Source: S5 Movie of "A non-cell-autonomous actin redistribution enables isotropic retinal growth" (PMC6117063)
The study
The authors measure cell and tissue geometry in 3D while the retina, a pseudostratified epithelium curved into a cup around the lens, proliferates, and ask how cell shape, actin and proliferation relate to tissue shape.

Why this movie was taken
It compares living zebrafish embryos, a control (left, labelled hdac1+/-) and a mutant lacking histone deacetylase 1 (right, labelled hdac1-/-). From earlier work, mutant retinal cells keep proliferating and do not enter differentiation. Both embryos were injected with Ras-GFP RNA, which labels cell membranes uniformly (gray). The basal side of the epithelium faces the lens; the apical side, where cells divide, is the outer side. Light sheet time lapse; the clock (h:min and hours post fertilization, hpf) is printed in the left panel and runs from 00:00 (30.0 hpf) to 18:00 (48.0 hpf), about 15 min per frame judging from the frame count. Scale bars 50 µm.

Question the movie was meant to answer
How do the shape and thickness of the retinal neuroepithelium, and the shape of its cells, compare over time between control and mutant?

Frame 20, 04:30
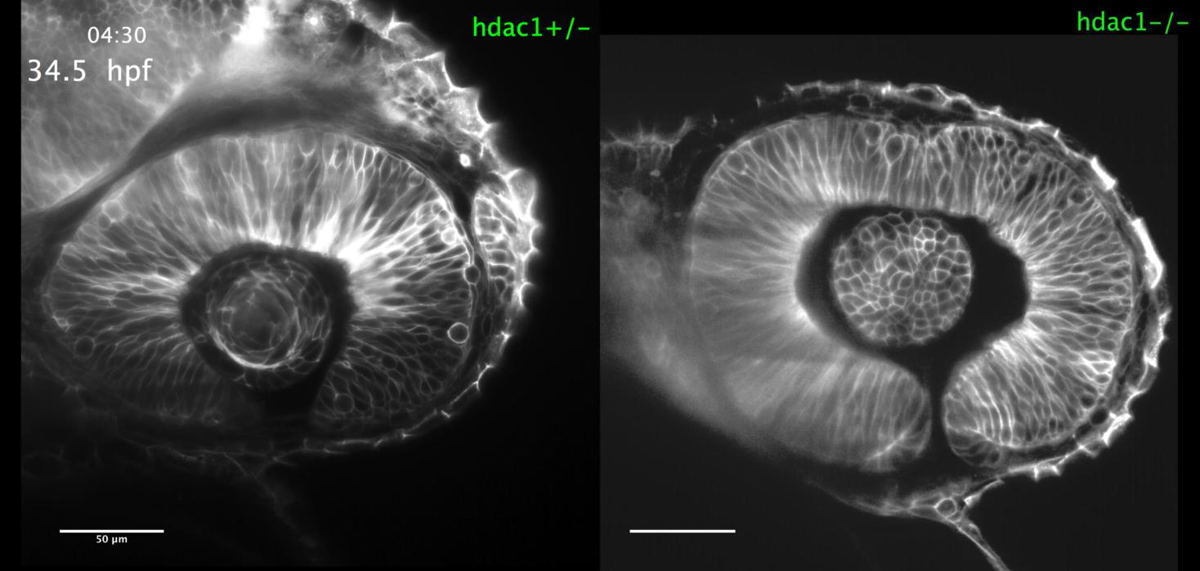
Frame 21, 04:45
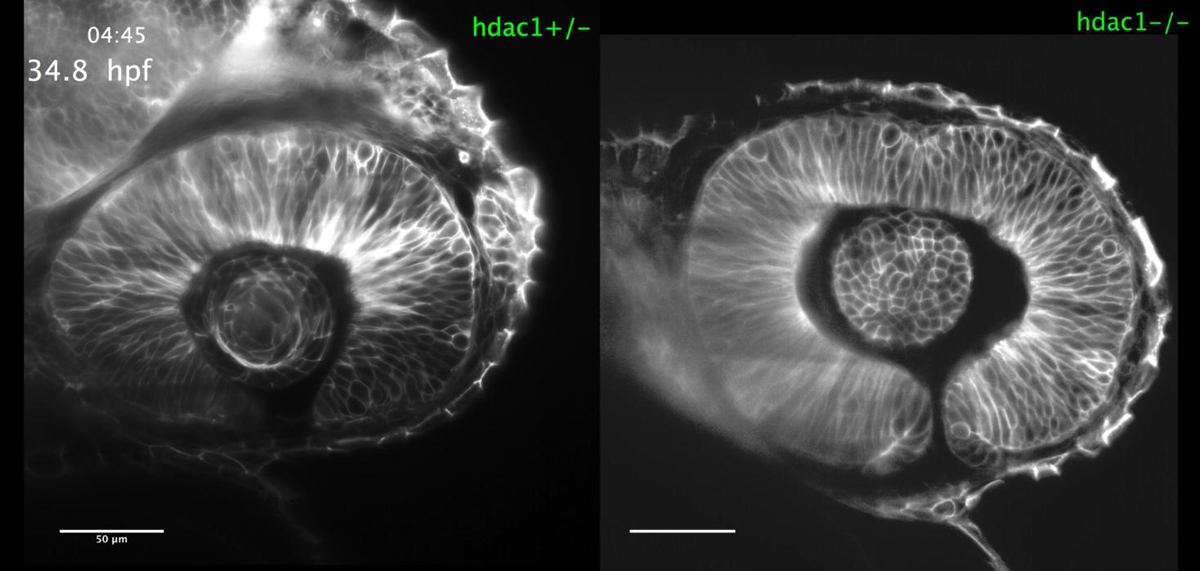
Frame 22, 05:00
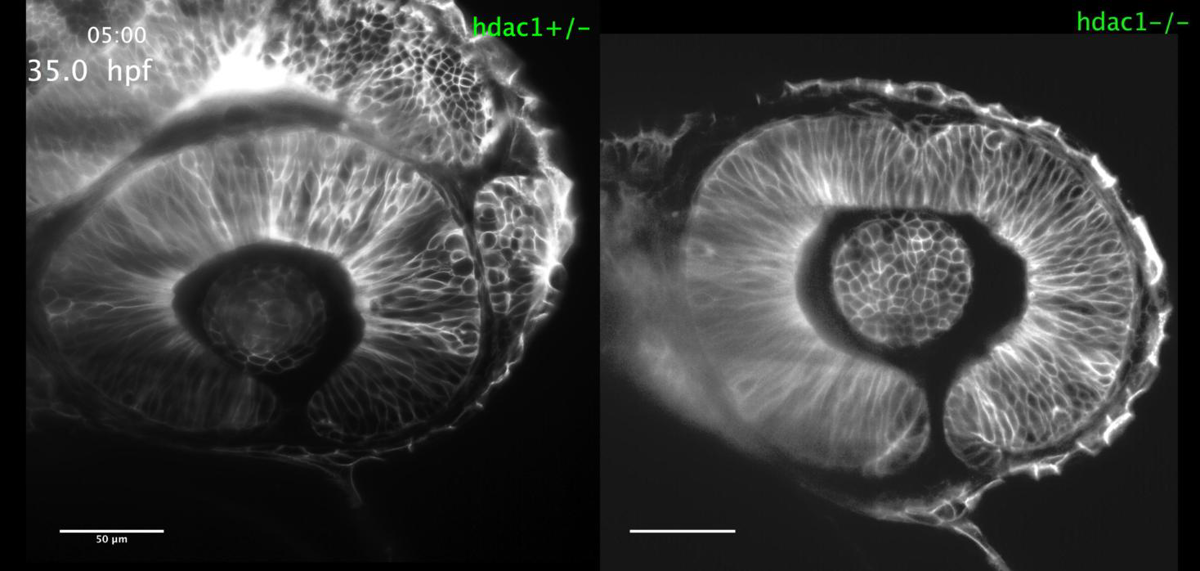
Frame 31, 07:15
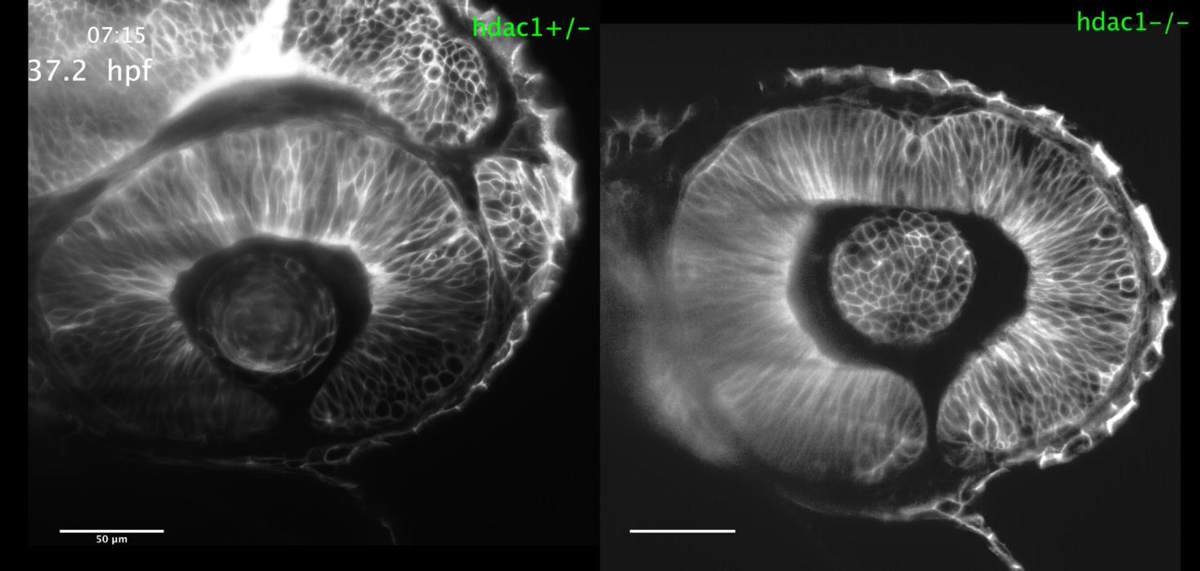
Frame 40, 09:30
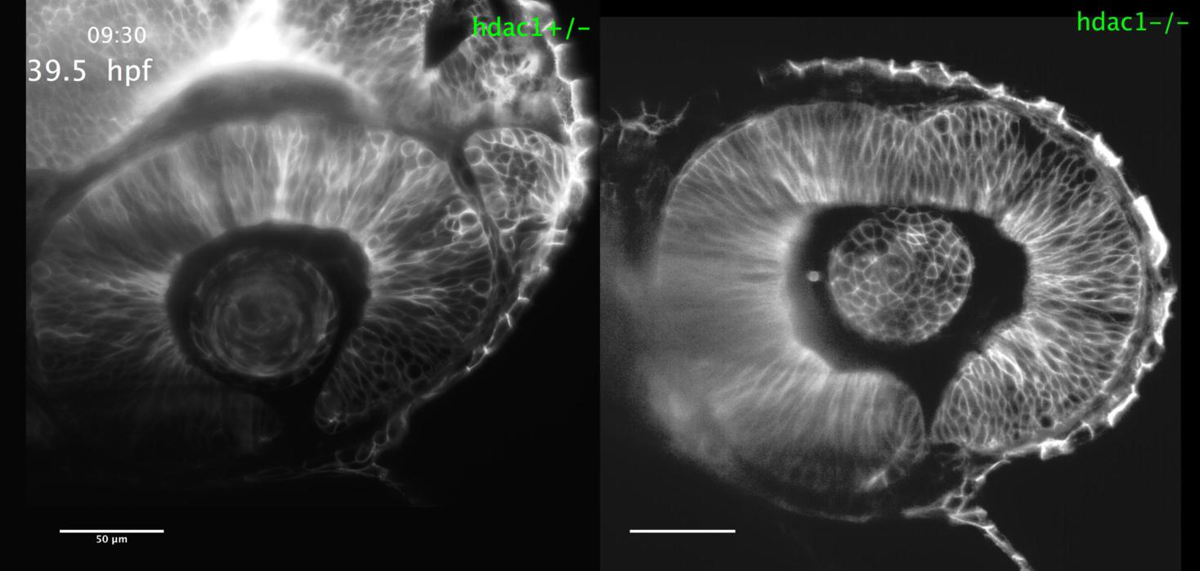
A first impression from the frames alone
Mutant retina grows mainly in its plane, so layer depth falls relative to cup size. Seen: the mutant cup section widens (about 200 to 265 µm in the notes) and its basal cavity enlarges. Over the same period the dorsal layer gains only about 5 µm (45 to 50 µm) and cells stay slender and radial. The control's dorsal layer reaches 60–65 µm. Inference: proliferation without matching cell elongation sends added volume into surface area, making a wide thin cup rather than a proportionally scaled one. The deficit may be regional, because temporal depth is similar in both embryos. Plane jumps (control frames 22, 35, 47; mutant frame 59) limit confidence.

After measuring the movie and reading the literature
Mutant fish retina widens but stays thin
Without Hdac1 the fish retina keeps growing wider but its layer stays thinner than normal, which the source paper already measures and models; in this one movie slice, though, depth keeps pace with width.

The central claim fails in this movie: the depth of the mutant layer does not fall relative to cup size. It is nevertheless a result of the source paper, measured there in 3D.

The zebrafish retina is one layer of long thin cells bent into a cup. As cells are added, the cup keeps its proportions only if the cells also grow taller. The first reader proposed that the hdac1 mutant grows mainly sideways.

I traced both faces of the mutant layer (one embryo) and measured depth perpendicular to the surface. The cup does widen: its outer arc grows from 235 to 291 µm between 34.5 and 48 hpf, and its basal cavity from about 7,200 to 11,300 µm2. The mutant is thinner than the one control throughout: dorsally 39 to 53 µm against 52 to 64 µm.

But the dorsal layer gains about 13-15 µm, not 5, and depth over arc stays flat. In 0 of 50 later frames is it more than 5% below its start; a sham retina held at constant depth would have dropped from 0.18 to 0.15, so the test could have seen it. In a matched dorsal sector the mutant ratio does not fall, while the control's slips from 0.56 to 0.50, so the section ratio gives no support for a mutant-specific fall. The cavity grows in the control too. Three one-frame changes of plane, at frames 54, 59 and 67, supply about 33 of the 39 µm rise in the mutant's basal arc. Dorsal edge placement is uncertain by about 6 µm at the start.

The paper has the stronger measurement. Fig 6E plots live height, low in mutants (about 45-51 µm) and rising to about 76 µm in wild type. Fig 6F' plots the 3D aspect ratio, falling from about 0.21 to 0.15 in mutants and steady in wild type. Figs 6F'' and 8 draw the wide thin cup, and Fig 6G predicts it. The text states it, citing this movie. The suggested follow-ups are also there: basolateral actin persists in mutants, and wild-type cells in mutant retina do not elongate. S5 Fig shows the same thinness after morpholino or inhibitor.

One section sees one in-plane direction and no proximal tissue, which may explain the mismatch (inference). Cell number, 3D area, actin and cause are untested here, and so is a regional deficit. S4, the other mutant movie, is too tilted and folded to help. A later paper, PMC12063663, follows the same perturbation to buckling. Nothing is left as new.

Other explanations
1. Plane changes inflate the widening and cavity. For: three one-frame steps hold about 33 of 39 µm of the basal-arc rise, and the lens section shrinks at frame 59. Against: the outer arc grows about 30 µm before the first step. Main cause of the basal-arc rise: 0.7; of all the widening: 0.1.
2. Near-proportional growth from a thinner start. For: the mutant is already thinner at 34.5 hpf and its section ratio is flat. Against: Fig 6F' falls in 3D. As an account of this section: 0.6; of the mutant in general: 0.15.
3. Delay. For: before 36 hpf the wild type also grows in area at nearly constant height. Against: the actin accumulation lasts to 70 hpf against 40 hpf. 0.2.
4. Cavity dilation stretches the layer. For: the mutant lens does not visibly enlarge while the cavity does. Against: the control cavity grows too. No pressure data. 0.1.
5. Regional deficit with temporal side spared: not tested. One section, axis not verified; the paper measured nasal, temporal and proximal regions, and I saw no regional plot.

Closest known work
PMC6117063 (source; opened): the same claim, in 3D, with theory, actin and transplants. Nothing of the claim is left as new; my section only fails to show the falling ratio.
PMC12063663 (opened): Hdac1 morphant retina keeps proliferating, stays pseudostratified and buckles. Same gene and shape loss; differs in measuring nuclear packing, at 48 and 72 hpf.
PMC6957215 (search extract only): by its title, nuclear movements promote apical expansion at the expense of elongation; related trade-off.
PMC8553407 (search extract only): hdac1 mutant cells in wild-type eyes; survival and differentiation, not thickness.

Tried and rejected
- Comparing mutant 0-140 degrees with control 80-170 degrees: unmatched; replaced by the matched 80-140 degree sector.
- Treating mutant frames 20-58 as one plane: wrong, there is a step at frame 54.
- Radial kymographs: confirm the steps; poor for absolute depth because rays are oblique and the pigment layer adjoins.
- S4 profiles: dorsal and lateral layers disagree; not used as a replicate.
- The control was traced at three frames only, dorsally, since deeper parts fade and one side becomes tangential. S7 was traced at two frames.

